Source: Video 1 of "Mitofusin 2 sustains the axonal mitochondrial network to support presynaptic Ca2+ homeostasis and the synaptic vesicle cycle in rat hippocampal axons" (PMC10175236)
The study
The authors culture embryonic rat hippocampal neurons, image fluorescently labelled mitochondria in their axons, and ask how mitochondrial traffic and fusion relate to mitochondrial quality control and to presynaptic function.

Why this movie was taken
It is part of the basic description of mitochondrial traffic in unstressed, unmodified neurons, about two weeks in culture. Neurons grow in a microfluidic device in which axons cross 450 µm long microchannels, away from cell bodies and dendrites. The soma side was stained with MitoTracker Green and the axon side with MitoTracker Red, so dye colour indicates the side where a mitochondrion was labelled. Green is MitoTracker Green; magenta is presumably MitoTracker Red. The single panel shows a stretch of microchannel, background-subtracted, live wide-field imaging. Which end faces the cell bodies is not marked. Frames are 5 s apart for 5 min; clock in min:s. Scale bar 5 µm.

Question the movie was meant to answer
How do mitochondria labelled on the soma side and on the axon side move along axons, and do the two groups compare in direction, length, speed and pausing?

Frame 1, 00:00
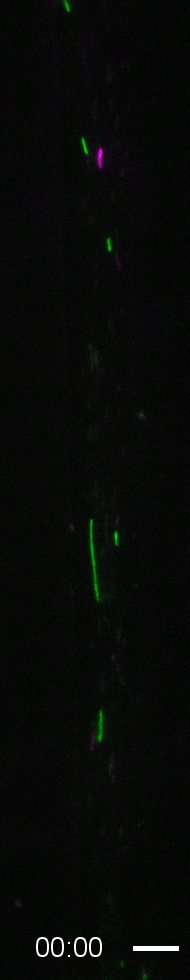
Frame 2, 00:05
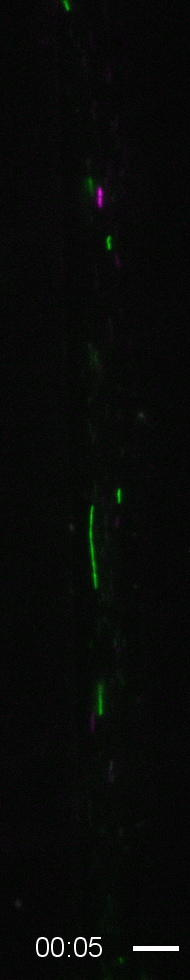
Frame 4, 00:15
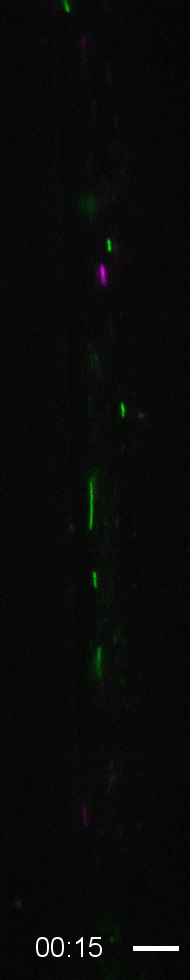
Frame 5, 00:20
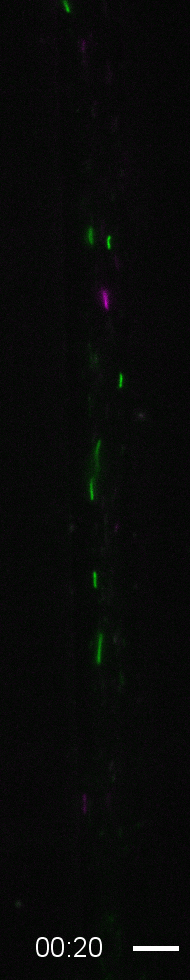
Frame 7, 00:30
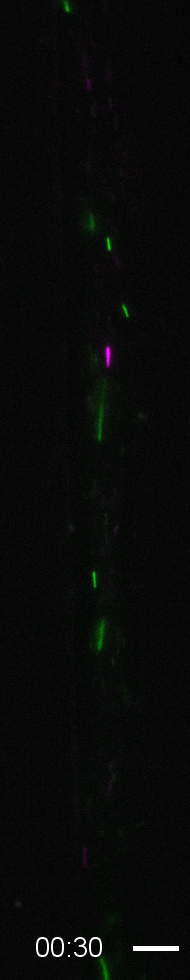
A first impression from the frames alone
A moving mitochondrion sheds its trailing end, and the fragment stays docked for the rest of the movie. Both ends of the thread first advanced together. By 00:10 a 1.7 µm piece had stayed behind while the leading part ran on, and it then barely moved to 05:00 as several mitochondria passed. Fission and anchoring thus appear nearly simultaneous. My inference is that anchoring of the rear, with motors pulling the front, could cause division and so deposit a mitochondrion at a chosen site. Two organelles travelling end to end are the main alternative.

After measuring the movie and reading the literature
Travelling mitochondrion leaves its tail end parked
In one clear case, a 9 µm mitochondrion moving away from the cell body along an axon separated within one 5 s frame into a 7 µm part that travelled on and a 1.7 µm rear piece that stayed nearby for about five minutes; the same paper already shows and describes an event of this kind in another movie.

Axonal mitochondria are partly carried by motors and partly parked. The question is whether one soma-labelled mitochondrion in Movie 1 divided while moving and left its rear end parked, and whether that says anything about how parking sites are filled.

What cannot be tested here comes first: matrix continuity before the split, Drp1, an anchor or a synapse at the site. Stretching, expected if motors pulled against an anchored rear, was looked for and not found.

The event itself is real, and it is one clear event among about six anterograde green traces. In frames 1 and 2 the thread is 81-82 px long (8.9 µm) and both ends advance 13-14 px. In frame 3 there is a 64 px leading part, an 11 px empty gap and a 16 px (1.7 µm) fragment. Length adds up, and signal does so to within 8% (41.1k in frame 2, 40.8k in frame 3, but 37.9k in frame 1). The fragment stays to 05:00 but is not rigid: it shifts about 0.8 µm and returns while a reference mitochondrion does not.

The easiest artefact, a thread sliding off a mitochondrion already there, fails: at that place in frame 1 the signal is lower than that of the parked piece alone. Two organelles travelling end to end are harder to exclude. A 0.11 µm gap should reduce signal to 0.65; the dips seen at the cut are 0.92 and then 0.76, with deeper points elsewhere along the thread. So no prior gap is resolved, though touching organelles remain possible (about 16%). I give division of one organelle about 80%.

In frame 2 the rear edge is already final while the thread is continuous, which allows rear arrest before scission. One event at 5 s sampling cannot set the order or the cause.

The pattern recurs in 1 of 2 other movies. In Movie 2, at 3:15-3:20, a moving mitochondrion leaves a small rear piece that stays within about 1 px until 5:00; the split is hidden by overlap with a resident, and my areas there do not conserve. That event is the paper's own Fig 2F, whose legend describes a small piece left in a new position. The Fig 1C inset seems to show the Movie 1 thread only after shedding. Movie 3, partly surveyed, shows only a stationary thread splitting.

Fission between moving and stationary axonal mitochondria is already described (PMC4705540). This is one more example of a known behaviour. The possibly new part, that rear arrest sets the cut, is untested; I put it at 8%.

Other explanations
1. The thread slid over a mitochondrion already parked there: about 3%. In frame 1 the thread at y571-583 peaks at about 93-123, dimmer than the parked piece alone (about 127-190, frames 3-4); overlap should add. It would also need the thread to shorten by about the fragment's length.
2. Two organelles travelling end to end, the rear one stopping: about 16%. Equal speeds in frames 1-2 and the dip to 0.76 at the cut in frame 2 fit it; a gap of 0.11 µm or more should dip to 0.65 and is not seen. Touching organelles below the optical limit remain possible.
3. Focus or tilt making one organelle look broken: under 1%. The parts move far apart.
4. Drift, splicing or saturation: rejected; the reference mitochondrion stays in place and the object is below 255.
5. Within division: the rear stopped because it had no motor or met an obstacle, with no anchor. Cannot be separated from docking. The 0.8 µm excursion speaks mildly against a rigid anchor.

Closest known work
Nearest: PMC10175236 (opened; the source), Fig 2F: the same deposit of a trailing piece. Differs: a fusion is seen first and it is read as complementation. Left as new: one more instance without a visible prior fusion (the movie starts with the thread already long, so an earlier fusion is not excluded).
PMC4705540 (opened; Drosophila larval axons): fusion, fission and combined events are regular; 27 of 35 were between stationary and moving mitochondria, about 0.05 per stationary mitochondrion per min. Differs: in the passages read, no statement that rear arrest precedes scission.
PMC8216566 (passages opened; model): motile and stationary pools exchange by transient fusion/fission or by stopping.
PMC5679753 (search abstract and model passages): external mechanical force recruits the fission machinery in cells; no axonal pulling in the passages returned.
PMC4798454 (opened; abstract only): fission typically follows fusion and may sense excessive length.
PMC9626967 (passages opened; review): syntaphilin tethers mitochondria to microtubules.

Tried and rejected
Overlap with an already parked mitochondrion (rejected). Search for a prior gap (none resolvable). Length and signal budgets. Drift check.
Not counted as repeats in the main movie: (a) frames 38-39, a thread at the top leaves a piece of about 24 px at y43-68 that stays to frame 61; local signal rises from about 130 to 205 when the rest leaves, but the thread runs out of the field and is defocused; (b) a dim piece at y about 590-620 left around frames 15-17, ambiguous because another mitochondrion passes at frame 18.
Movie 2 area check: before 224 px, after 74 plus 218 px for the blurred leading part at frame 42, so my thresholded ratio-image areas do not conserve; the paper's own areas nearly do (1.67+0.84 against 2.64). In frame 40 the object merges with a resident mitochondrion.
Movie 3: strip kymographs and one crop only; no frequency attempted.

